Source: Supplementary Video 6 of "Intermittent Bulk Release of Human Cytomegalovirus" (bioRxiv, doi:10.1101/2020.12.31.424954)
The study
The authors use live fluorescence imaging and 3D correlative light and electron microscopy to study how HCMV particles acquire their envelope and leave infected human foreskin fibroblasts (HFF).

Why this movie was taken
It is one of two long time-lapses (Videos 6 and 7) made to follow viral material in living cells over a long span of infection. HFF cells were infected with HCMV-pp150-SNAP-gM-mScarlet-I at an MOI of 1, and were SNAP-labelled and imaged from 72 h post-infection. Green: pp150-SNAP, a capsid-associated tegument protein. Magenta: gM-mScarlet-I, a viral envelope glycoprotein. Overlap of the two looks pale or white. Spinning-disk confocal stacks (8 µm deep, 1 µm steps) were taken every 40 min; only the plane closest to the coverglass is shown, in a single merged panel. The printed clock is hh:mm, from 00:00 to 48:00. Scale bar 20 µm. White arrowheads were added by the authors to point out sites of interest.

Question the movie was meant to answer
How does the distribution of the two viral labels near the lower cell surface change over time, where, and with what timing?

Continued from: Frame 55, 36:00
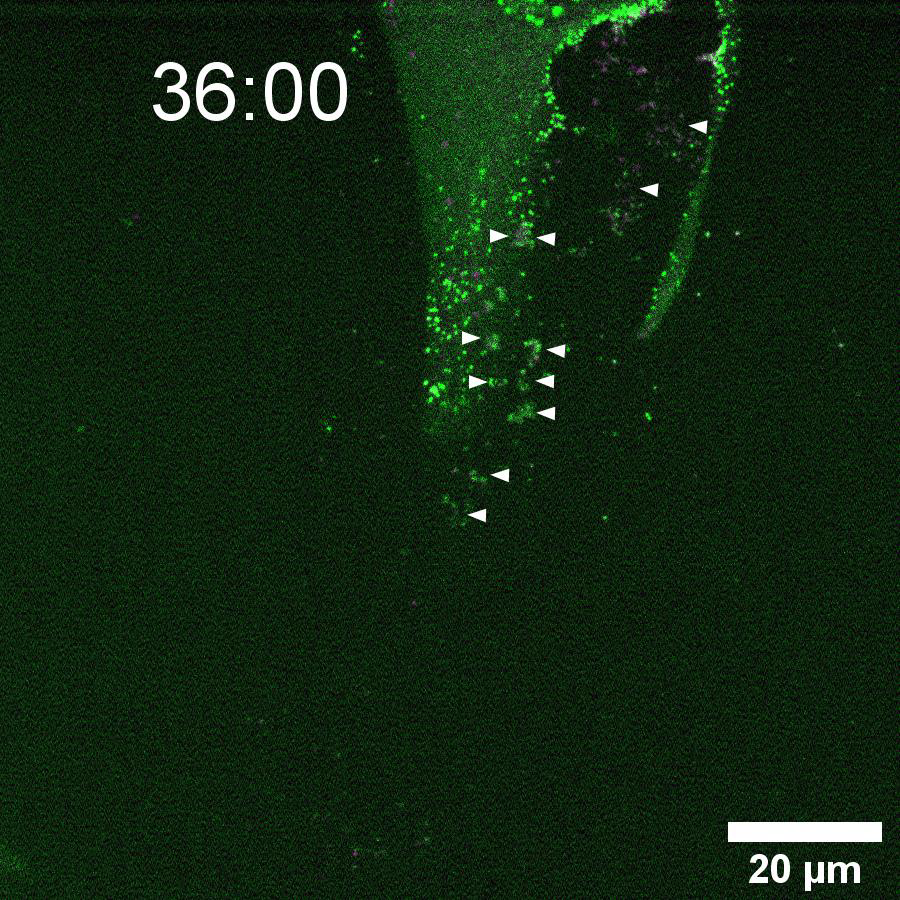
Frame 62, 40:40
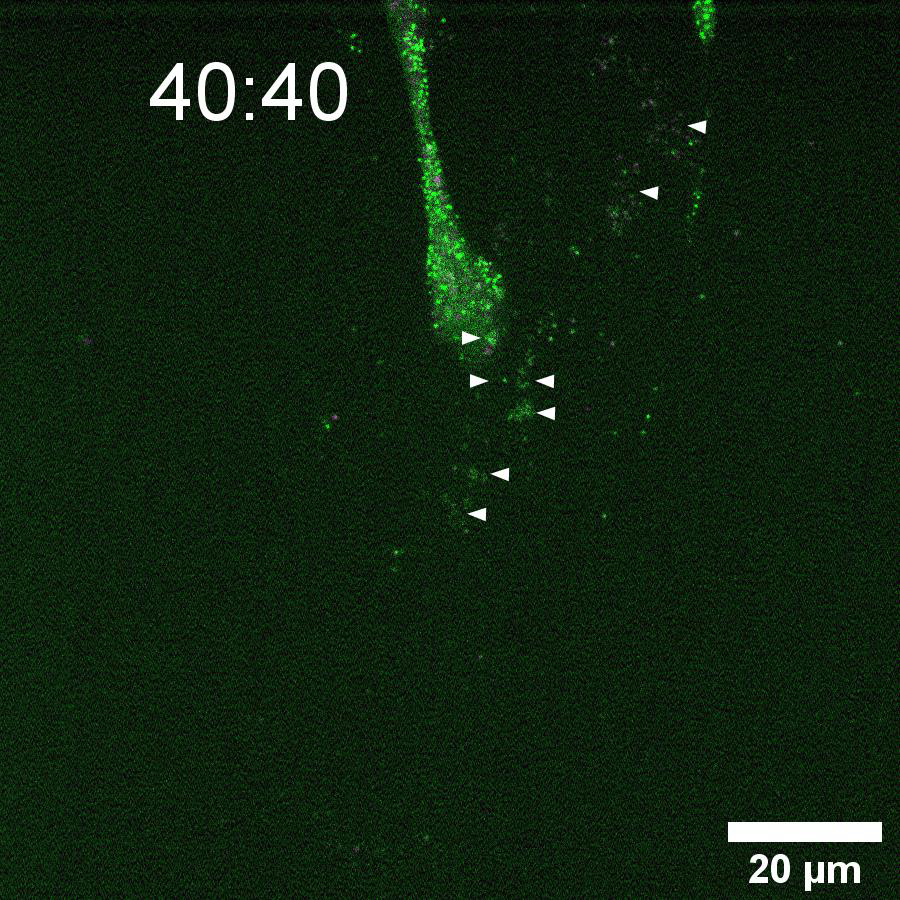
The cell's trailing end is letting go of its infected ground, and most of the deposited virus now lies on glass with no cell in this plane. The broad rear arm narrows steadily to 40:00 while its tip shortens only about 7 µm. It then collapses within 40 minutes into a thin strand with a swollen end crowded with pp150 puncta, so its side adhesions probably failed before its tip. The other arm retracts over 35 µm, thins and fragments by 39:20, leaving a line of pp150 puncta, probably shed particles or membrane fragments.

The oldest deposits and scattered gM-bearing remnants hold position, though dimmer, as expected of extracellular particles stuck to the substrate. Not all resist. One deposit breaks into specks by 38:40. Another, at the arm's edge, is carried sideways about 4 µm as the arm narrows, then mostly disappears in the collapse, leaving a faint trace. It behaved as material attached to the cell, perhaps not yet released or still gripped by its membrane, so a fixed position under a cell does not by itself prove attachment to the glass.

gM spots without obvious pp150 become clearer in the arm from 37:20, perhaps trafficking membranes.

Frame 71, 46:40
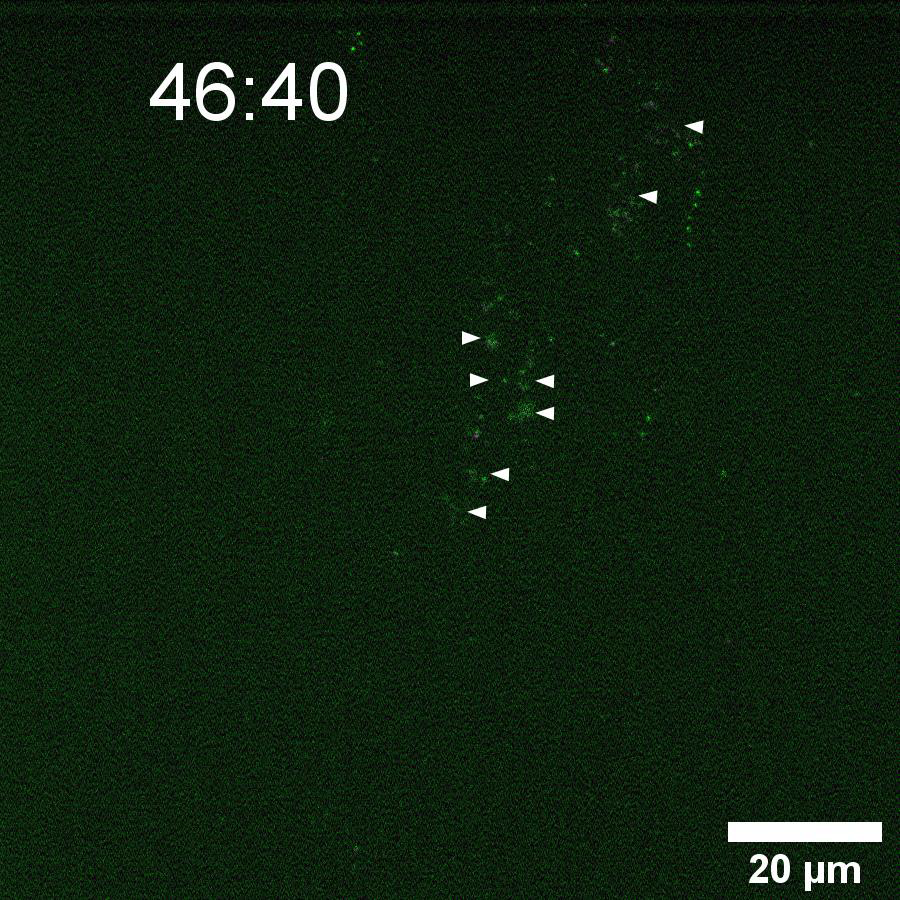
The infected cell withdraws completely from this field and leaves its deposited virus on bare glass. The trailing end recoils about 7 µm in the first 40 minutes, continues more slowly and unevenly, and is gone by 46:40. It contracts into a compact, brighter knob as it goes, so pp150 puncta are probably being packed into less volume rather than newly made. Some gM still shows near its tip.

The deposit hidden under this end at 40:40 is uncovered by 41:20. It then holds position, like a group just ahead of it and the older patches, for over five hours. With no cell left in this plane to hold them, they are most likely extracellular particles stuck to the substrate, though the fusion that released them is unseen.

The tail leaves few puncta along its own path. The clustered deposits instead mark the assembly compartment's former route, which argues for delivery at discrete sites rather than general shedding during retraction.

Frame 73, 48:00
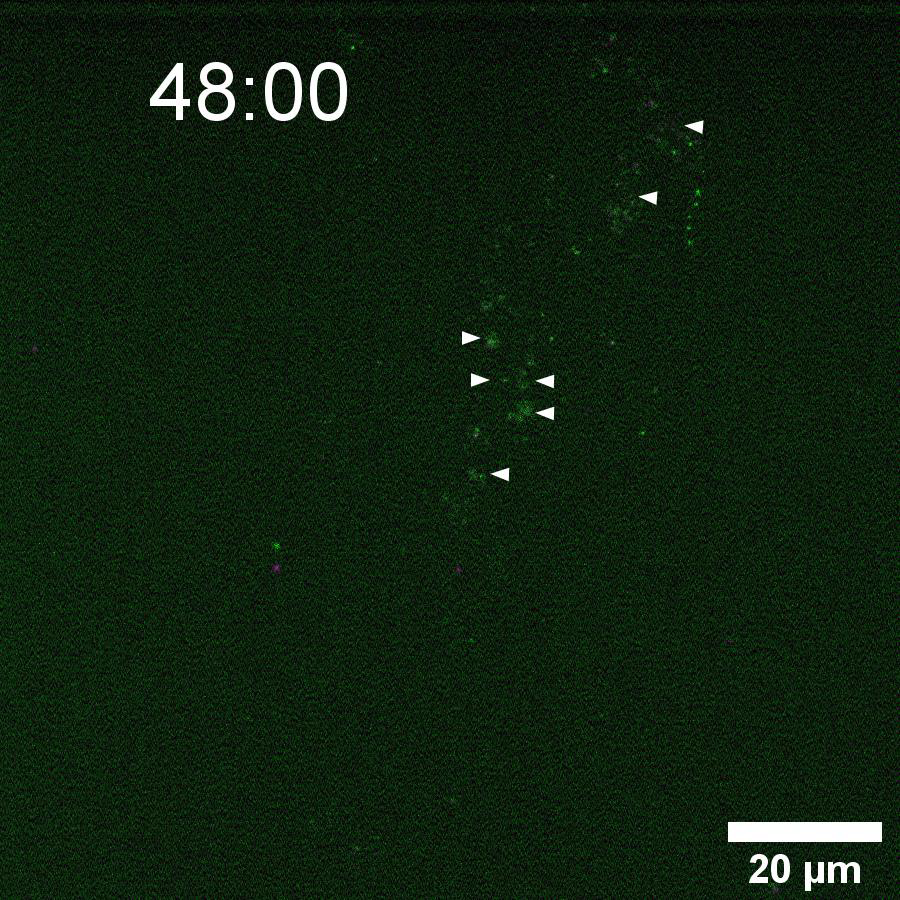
The deposited virus stays put on bare glass to the end of the recording, 120 h after infection, and no cell returns to this plane. The larger patches, the scattered remnants and the line of pp150 puncta shed by the retracting arm all keep their positions. The lowest patch also persists, faintly, after its arrowhead is removed. Attachment of what remains therefore does not depend on an overlying cell.

A few isolated puncta behave differently, appearing or vanishing between frames, so they are probably particles drifting through the medium or only loosely bound. At 48:00 a pp150 spot and a gM spot lie about 3 µm apart; they could be one moving particle caught in successive exposures, or two unrelated ones.

Over the whole movie, clusters carrying both labels first appear at the assembly compartment around 17 h, and deposits emerge behind it from about 21 h to 33 h. This supports repeated bulk delivery at discrete basal sites, although membrane fusion was never resolved. In the isolated patch marked first at 20:00, both labels fade by about a third between 40 h and the end while their ratio stays near 3, so with no cell above it gM is not lost preferentially.

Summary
This HCMV-infected fibroblast gathers viral material in a juxtanuclear assembly compartment and lays it down in bulk beneath itself. At 00:00 (72 h post-infection) pp150 is mostly diffuse, the nucleus is half as bright as the cytoplasm, and gM is a faint patch beside it. gM membranes accumulate there by 12:00, and from 14:00 spots carrying both labels appear among them, probably capsids associating with envelope-donor membranes. The nucleus meanwhile fills with granular pp150, passing the cytoplasm by 17:20. Large co-labelled bodies form at the compartment's nuclear-facing side from about 16:40 to 17:20, too big for single virions and probably clusters of particles in large vesicles. The cell then spreads and migrates. Bodies emerge behind the advancing compartment from 21:20, and by 28:00 they form a trail marking its route. The last two, about 11 and 15 µm long, separate by about 33:20. The rear then retracts over them, removing about four-fifths of the first by 34:00. The cell has left by 46:40, and several deposits persist on bare glass to 48:00. The fusion step presumed to release them is never seen.

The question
The movie answers this partly. Both labels shift from the assembly compartment to discrete, stationary patches at the lower surface. Clusters appear at the compartment from about 17:00. Deposits are left behind it one after another from 21:20 to about 33:20, along its path rather than at the cell margin (20:40 to 28:00 show the trail growing). Some may have been laid earlier, around 17–19 h, and become visible only once the compartment and nucleus moved off. In the companion Video 7, similar fixed patches persist for hours around a compartment that hardly travels, so deposition does not need migration; migration spreads it into a trail. Persistence without an overlying cell (48:00) makes extracellular virus likely for what remains. One deposit was instead dragged several micrometres by the cell and mostly lost, so holding position is not proof of release. One plane every 40 min cannot show envelopment, fusion or exact delivery times.

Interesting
1. Deposits grow richer in pp150 relative to gM. In the 11 µm one pp150 doubles from 28:40 to 31:20 while gM stays level, so particles are probably added or concentrated there; gM dispersing into the plasma membrane is not needed. Older deposits do lose gM, but mainly in one step at 27:20 shared with a focus shift that also dims particles on bare glass. Confidence is moderate for the pp150 gain, low for gM dispersal. Unequal labelling from a single SNAP pulse could also contribute. Test: fast TIRF with a pH-sensitive luminal tag, plus a second SNAP pulse.

2. The retracting rear is scalloped and lined with pp150 puncta (34:00), and it takes part of each large deposit. Particles may bridge membrane and substrate, or some material may not yet have been released. Removal is certain, its cause is not. Test: stain unpermeabilised cells for glycoprotein B, add heparinase, and block migration.

3. Nuclear pp150 rises about fivefold from 08:00 to 31:20, while gM over the nucleus stays comparatively low, so focus alone does not explain it. pp150 is found on isolated nuclear capsids (PMC9600257), so capsids may be accumulating; free pp150 entering the nucleus, or granules just beneath it, would look similar. The pp150 rods without visible gM beside it (20:40) may be capsid-free aggregates or capsid arrays. Test: correlative electron microscopy, and co-labelling of a capsid protein.

